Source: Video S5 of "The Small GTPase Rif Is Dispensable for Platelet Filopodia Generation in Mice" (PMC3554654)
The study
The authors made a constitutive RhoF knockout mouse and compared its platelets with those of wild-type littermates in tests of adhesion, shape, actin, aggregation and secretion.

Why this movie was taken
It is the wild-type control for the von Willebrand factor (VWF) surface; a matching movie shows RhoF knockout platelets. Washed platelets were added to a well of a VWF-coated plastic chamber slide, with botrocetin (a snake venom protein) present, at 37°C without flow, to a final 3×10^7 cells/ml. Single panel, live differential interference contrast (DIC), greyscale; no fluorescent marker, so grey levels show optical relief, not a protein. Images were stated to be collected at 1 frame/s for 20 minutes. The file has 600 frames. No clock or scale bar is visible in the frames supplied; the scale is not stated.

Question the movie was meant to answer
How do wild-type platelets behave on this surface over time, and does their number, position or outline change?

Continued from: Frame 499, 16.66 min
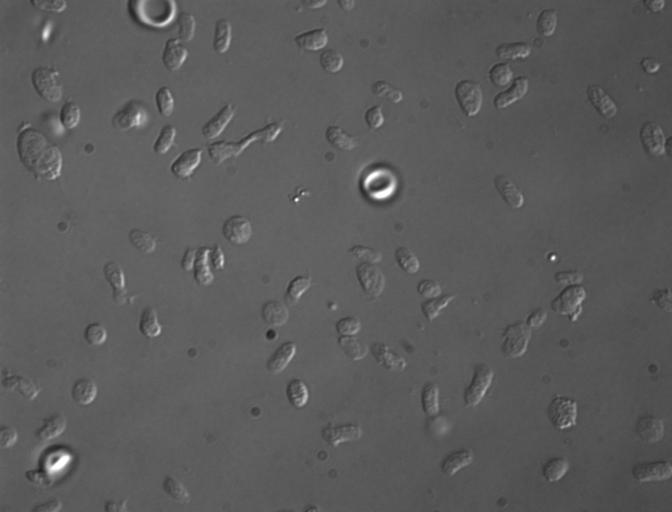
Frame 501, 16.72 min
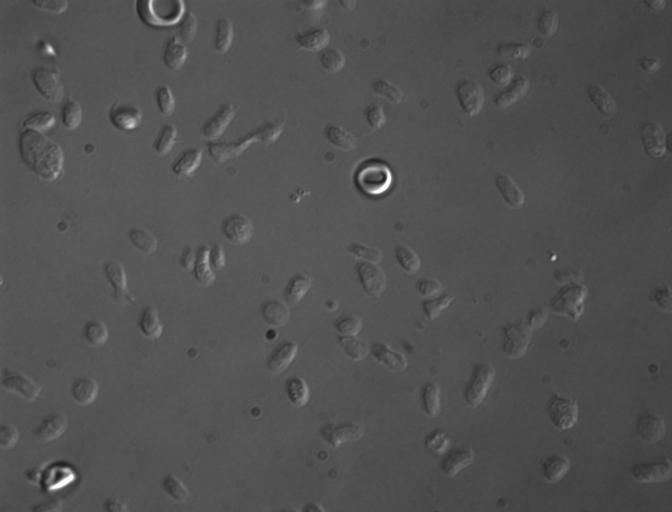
Floating platelets are coming to rest against platelets already bound, so bound cells still serve as landing sites late in the movie. The blurred cell that left the ragged upper-left platelet first swings against the upper end of the giant cell as a bright oval, then lies there more sharply defined. Low in the field, another blurred platelet moves away from the rod's lower end and comes to lie beside the curved oval. Shared VWF–botrocetin bridges between GPIb receptors could hold both, but contact this brief does not prove capture. The lingering cell beside the small upper-left oval is now crisp; the focal plane probably moved up, so this need not mean it settled.

That shift also softens the bound cells, making the apparent shortening of spikes on the pointed platelet right of centre unreliable as evidence of retraction. The waisted platelet's lower end does appear to extend a fine, straight process, probably a filopodium. Anchored bodies and the dumbbell hold their places, without lamellae.

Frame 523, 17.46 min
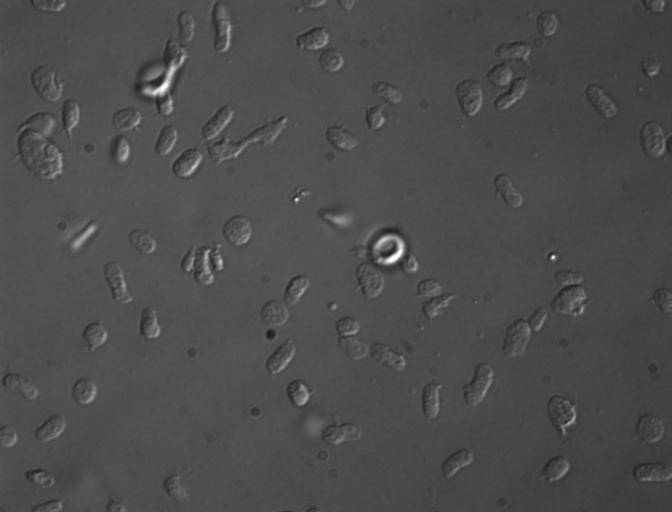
Capture and release continue late in the movie, while firmly held platelets keep probing with filopodia. The cell at the giant platelet's upper end stays there, and the lingering one moves just below the small upper-left oval, becomes rod-like and keeps its place from about 17.09 min; both are now probably held by VWF–botrocetin bonds. The platelet beside the low curved oval instead slips past it and is gone by 17.09 min, so that contact was not capture. A rod entering at the top edge lies end to end with a platelet, which lengthens only in appearance.

Focus returns by 16.86 min, so most reappearing spikes, including those on the pointed platelet, are not a synchronous burst. Real remodelling is more local: the spiky round platelet at lower right draws one end into a pointed process by 17.32 min, and a nearby rod bends, probably through actin protrusion and actomyosin contraction respectively. The waisted platelet's fine process is no longer clear. Passing red cells dislodge nobody, and no lamella forms.

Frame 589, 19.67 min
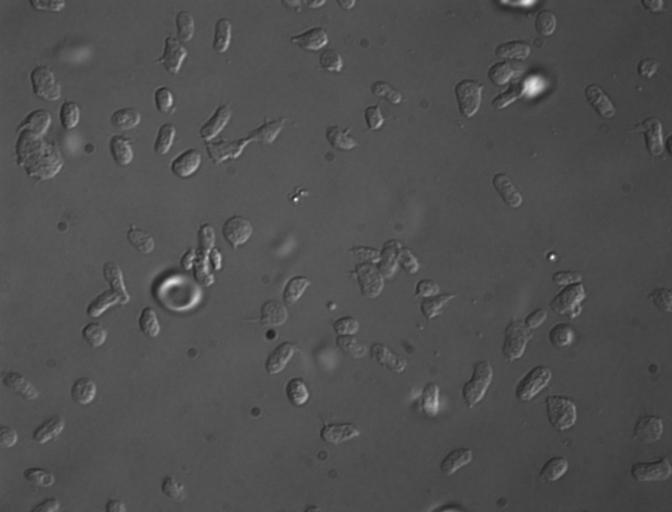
Capture picks up again near the end: at least four newcomers are held in about two minutes. A drifting platelet follows a probable red cell into the central group, lodges between the bound cells as a rod by about 17.7 min and flattens there. Another touches the waisted platelet at about 18.0 min, swings on the round neighbour below and settles by 18.6 min, tilted, spanning the gap between the two. Others settle on the cluster left of centre and on open floor at the lower right, where an oval holds from about 18.6 min and a round cell from about 19.0 min. Bound cells are thus landing sites again, probably through VWF–botrocetin–GPIb bonds. The lingering upper-left cell tips into a crisp oval in place, supporting its capture, whereas the rod at the top edge is gone by 17.83 min.

Remodelling remains local and reversible. The round platelet above the dark speck shows a long, fine filopodium at 18.19 min, little or none at 19.30, and a long one again by about 19.5, fitting repeated actin extension and retraction. The round platelet beside the newly bridged pair draws out a point from 18.93 min. The spiky lower-right platelet instead loses its long point and becomes angular and slightly broader, perhaps through limited spreading. The dumbbell's neck persists, and no broad lamella forms.

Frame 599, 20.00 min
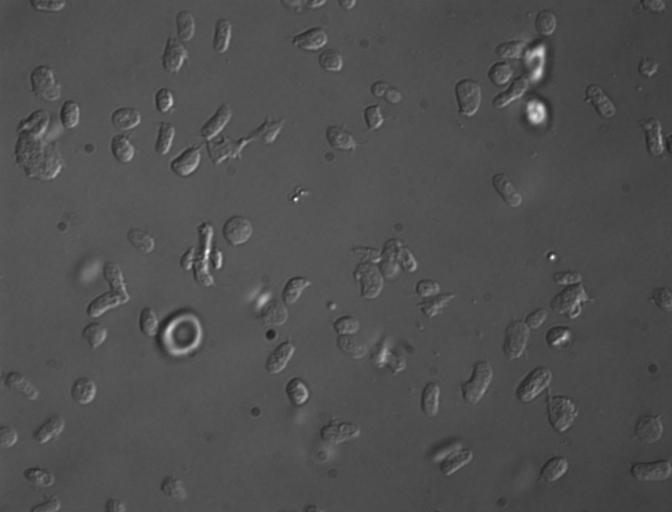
The movie ends with many more platelets anchored than at the start, still exchanging filopodia rather than spreading. Over these last seconds, the angular lower-right platelet sends a fine process toward the oval above it, and the spiky one above and to its right extends another. Meanwhile the ragged upper-left platelet loses its spikes, and the round platelet above the dark speck draws in its long filopodium within about 10 seconds. These opposite changes in cells that stay in focus fit local actin assembly and retraction.

Newly captured cells are still settling: the platelet on top of the left-of-centre cluster tips from an oval to a bright, edge-on rod without leaving, so it is held by a small contact. A small waisted platelet in the upper middle shows two rounder lobes; it was already two-lobed well before these frames, so a lasting constriction or two joined cells is likelier than a fresh pinch, and division is not shown.

A blurred platelet leaves a low oval, which stays put, and drifts to another, its capture unresolved. The dumbbell keeps its neck. The absence of broad lamellae fits GPIb-dominated signalling, with limited αIIbβ3-driven spreading, though neither was measured.

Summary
In this system, botrocetin lets surface VWF engage platelet GPIb without flow; bound platelets then probably remodel actin downstream of GPIb. At 0.00 min most platelets were still in suspension. From about 0.67 min some held their places while others slid or drifted on; about 13 cells were stationary then, about 40 by 2.68 min and about 65 by 5.3 min, some against neighbours already bound. Early broadening was mostly discs tipping face-on.

Remodelling lagged behind capture. Probable first filopodia appeared at about 4.2 min and convincing ones from about 4.75–5.9 min, followed by waists, bends and ragged edges by 8.90–11.44 min, probably from actin protrusion and actomyosin contraction. These changes were staggered and often reversible: spikes extended, shortened and returned, while some platelets stayed smooth.

Recruitment nearly stopped after about 5.3 min, with only a few additions up to about 16 min, then resumed modestly from about 16–17 min. Rolling cells, probably red cells, passed bound platelets without dislodging them. By 20.00 min many platelets were anchored, with short or fine protrusions and no broad lamellae, as expected when αIIbβ3-driven spreading is limited.

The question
Wild-type platelet number on the surface rose steeply to about 5.3 min, stayed almost level to about 16 min, and rose a little again at the end; compare 0.67, 2.68, 5.3, 16.45 and 20.00 min. Once firmly held, most platelets kept their positions, as the matching layouts at 11.44, 16.59 and 20.00 min show, although loose ones slid, tipped or left. Outlines changed from smooth discs to a mixture of smooth, waisted, angular and spiky forms. Spreading was slight: in 31 isolated platelets the footprint at about 16 min was about the same as at 7.7 min (median ratio 1.0), and none grew by more than 40%. Wild-type platelets on collagen-related peptide, in a companion movie, flatten into broad, ragged sheets.

The movie answers the descriptive question clearly for number and position, but only partly for outline, because tilt and focus mimic shape change and fine filopodia are near the limit of detection. Rates are uncertain because the frame timing is. It cannot show RhoF's role by itself or prove that GPIb was the receptor. The companion knockout movie also shows capture and irregular outlines on this surface, but it was only looked at broadly; a review of knockout studies concludes that Rif plays no critical role in platelets, probably through overlap with other Rho GTPases (PMC4357237).

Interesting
1. Neighbours on the same surface responded differently: some were spiky by about 5 min, one round platelet only from about 14.8 min, and others stayed smooth. A late arrival, seen beside the central pair from about 9.5 min, had processes by 10.3 min. Platelet age, GPIb number or contact area could set the threshold. I am confident of the variation, not its cause. Imaging calcium and contact area (by interference reflection), with labelled GPIb and young platelets, would test this.

2. A dumbbell-shaped body kept its neck from 2.68 to 20.00 min, though the neck thickened late, while both ends became ragged. It could be a barbell proplatelet that failed to divide, or two joined platelets; barbell forms are known preplatelets, rarely seen in normal mouse blood smears (PMC7614665). The persistence is clear; the identity is a guess. Tubulin and membrane labelling would distinguish them.

3. Bound platelets served as landing sites (2.68, 4.08, about 10 and 17–20 min), perhaps through VWF–botrocetin bridges, αIIbβ3 or chance settling. I am moderately sure that some of these contacts are adhesive. Comparing landing positions with random placement, with GPIb or αIIbβ3 blocked, or without botrocetin, would test this.

